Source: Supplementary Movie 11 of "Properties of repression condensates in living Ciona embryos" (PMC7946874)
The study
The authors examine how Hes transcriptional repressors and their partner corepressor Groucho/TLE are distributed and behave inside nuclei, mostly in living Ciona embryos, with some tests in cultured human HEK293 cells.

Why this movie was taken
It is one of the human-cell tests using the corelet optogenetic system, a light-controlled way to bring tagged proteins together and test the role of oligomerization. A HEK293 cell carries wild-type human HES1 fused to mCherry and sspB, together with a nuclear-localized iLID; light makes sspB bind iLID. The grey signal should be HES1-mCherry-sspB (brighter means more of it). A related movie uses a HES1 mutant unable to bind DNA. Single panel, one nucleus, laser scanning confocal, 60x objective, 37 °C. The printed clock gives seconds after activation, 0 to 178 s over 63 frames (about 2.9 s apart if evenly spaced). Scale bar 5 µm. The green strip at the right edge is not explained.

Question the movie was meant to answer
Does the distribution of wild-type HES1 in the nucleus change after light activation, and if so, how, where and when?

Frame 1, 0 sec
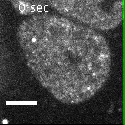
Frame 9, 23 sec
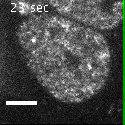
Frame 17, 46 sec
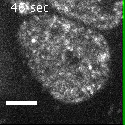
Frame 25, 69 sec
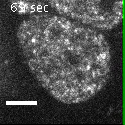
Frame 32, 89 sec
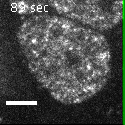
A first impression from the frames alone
Light-exposed wild-type HES1 coarsens into a fixed, irregular network instead of forming growing round droplets. Frames: HES1 goes from nearly smooth to patchy over three minutes. The patches recur at the same nuclear positions, and I see no clear growth, rounding or fusion. Established: corelets raise local valence, which in many systems is enough to drive round condensates. The earlier notes report that the DNA-binding mutant forms many discrete foci; that movie is not shown here. Inference: DNA binding may spread HES1 over many anchored sites, buffering the free pool and opposing droplet formation. This would be the reverse of chromatin simply seeding condensates. One nucleus with no dark control cannot establish it.

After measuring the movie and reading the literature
Light barely changes HES1's existing nuclear pattern
When light is used to cluster the human repressor HES1, a patchy nuclear pattern already visible in the first frame becomes only about a fifth to a third stronger in the two nuclei seen, whereas in two nuclei with a HES1 that cannot bind DNA an almost even signal gains contrast nearly threefold.

What cannot be tested comes first: there is no dark control, core level, DNA channel or free-pool measurement, and each construct is seen in one field. Cause and mechanism are therefore inference.

Light should multimerise HES1 through corelet cores. The first reader saw wild-type HES1 pass from nearly smooth to a coarse, fixed network, and suggested that DNA binding buffers it against forming droplets.

A small rise in patchiness is real in 2 of 2 wild-type nuclei: 1.20-fold (1.13-1.28) and 1.32-fold (1.16-1.57), with steady brightness and little drift. The rest needs correcting. Frame 1, labelled pre-activation in Supplementary Fig. 4, already carries 75% and 67% of the final contrast. Projected on the late pattern it is lower, 0.59 and 0.51, so the pattern also rearranges. The length scale does not grow (0.37 to 0.35 um), and bright regions are no more connected than in random fields of equal spectrum. Positions persist equally in wild type and mutant from block to block (82%), and about half of wild-type peaks are re-found after three minutes.

In Movie 12, frame 1 of the two DNA-binding-mutant nuclei holds only 22% and 16% of final contrast, which then climbs 2.7-3.0-fold. In the main mutant nucleus 58% of 64 long-lived foci brighten by over 20%, against 1 of 25 in wild type. The difference survives matching for pixel size and contrast. The mutant foci do not coarsen either (0.34 to 0.27 um).

The likeliest account, about 55%, is that wild-type HES1 already sits unevenly on chromatin and multimerisation strengthens that modestly. Three measurements count against a simple version. The mutant neighbour ends at contrast 0.28, level with wild type and far below the main mutant's 0.52, so stoichiometry is a serious rival. Peak persistence is equal. DNA-binding-competent HES1 joins compact foci on TLE corelets.

The source paper already shows the before-and-after images, reports more dynamic mutant droplets, shows in Ciona that wild-type puncta resist fusion, and argues that DNA binding limits growth and coarsening, or inhibits phase separation. NUP98-HOXA9 gives a similar result with explicit competition between DNA binding and self-association. BRD4 corelets have pre-light puncta, although there chromatin binding promotes condensation. What remains is a caution about Movie 11: in two nuclei, most of the structure's strength is present in the first frame.

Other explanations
1) Unequal corelet stoichiometry or expression, about 30%. For: the mutant neighbour, brighter than the main mutant nucleus (69 against 48), reaches CV only 0.275 (0.217-0.332) against 0.52, level with WT 0.25-0.30, so genotype alone does not set final contrast. Against: it still starts low (0.096) and rises about 2.9-fold. Its crop is 15 um2. Test needed and not possible here: level- and core-matched cells.
2) Little effective light clustering in this WT field, the rise being focus or shape change, about 10%. For: no dark control. Against: 2 of 2 WT nuclei rise, with an early step after frame 1, though both share the field and any focus shift.
3) Soluble-pool buffering by many DNA sites, the first reader's mechanism: nested within the best explanation, about 15%. Needs FCS or single-molecule tracking; untested.
4) Purely imaging artefact, under 5%: covariances at lags 1, 2 and 3 agree within a few percent in WT.

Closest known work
Nearest: PMC7946874 (source; opened): same cells, images and idea that DNA binding limits condensate growth. Left as new: only the measured share of WT structure present in the first frame.
PMC8983581 (opened, passages): NUP98-HOXA9 in HEK293T; weakening DNA binding gives fewer, larger, round, fusing condensates with >2-fold higher partitioning, read as DNA binding competing with self-interaction. Same direction; differs in protein, no light trigger. In HES1 the mutant gives more, not fewer, objects.
PMC11238092 (opened, passages): BRD4 corelets in U2OS; pre-light puncta; blocking chromatin binding gives fewer, larger condensates. Differs: there chromatin binding promotes condensation (lower valence needed).
PMC8613291 (opened, passages): simulation; chromatin contacts aid nucleolar nucleation but hinder coarsening.
PMC10104779 (opened, passages): FUS corelets; slow subdiffusive coarsening in nuclei without sequence-specific DNA binding.
PMC9300671, PMC8458463, PMC7268505: search results only, not opened.

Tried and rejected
- Noise, codec, bleaching and drift as the source of rising contrast: rejected.
- Early estimate from frames 1 and 3 (79% of late contrast) includes a post-light frame; replaced by frame 1 alone (75% and 67%), which is lower.
- Coarser pixels hiding round foci in WT: the mutant resampled to 0.161 um/px stays punctate (skew 1.73).
- Matched contrast: mutant at WT-like contrast (sd 0.25-0.31) is still more skewed (1.7-1.9 against 0.8-1.0).
- 'New signal avoids old peaks' (r = -0.12): not claimed; regression to the mean biases it, and Movie 10 HES1 gives -0.11.
- WT less mobile (MSD 0.026 against 0.036 um2 over 10 frames): different frame intervals and limited localisation; not interpretable.
- First neighbour measurement had edge effects; redone.
- Grey scaling and offset may differ between movies, which affects absolute CV but not within-nucleus ratios.
- Not measured: fusion in the human mutant movie.

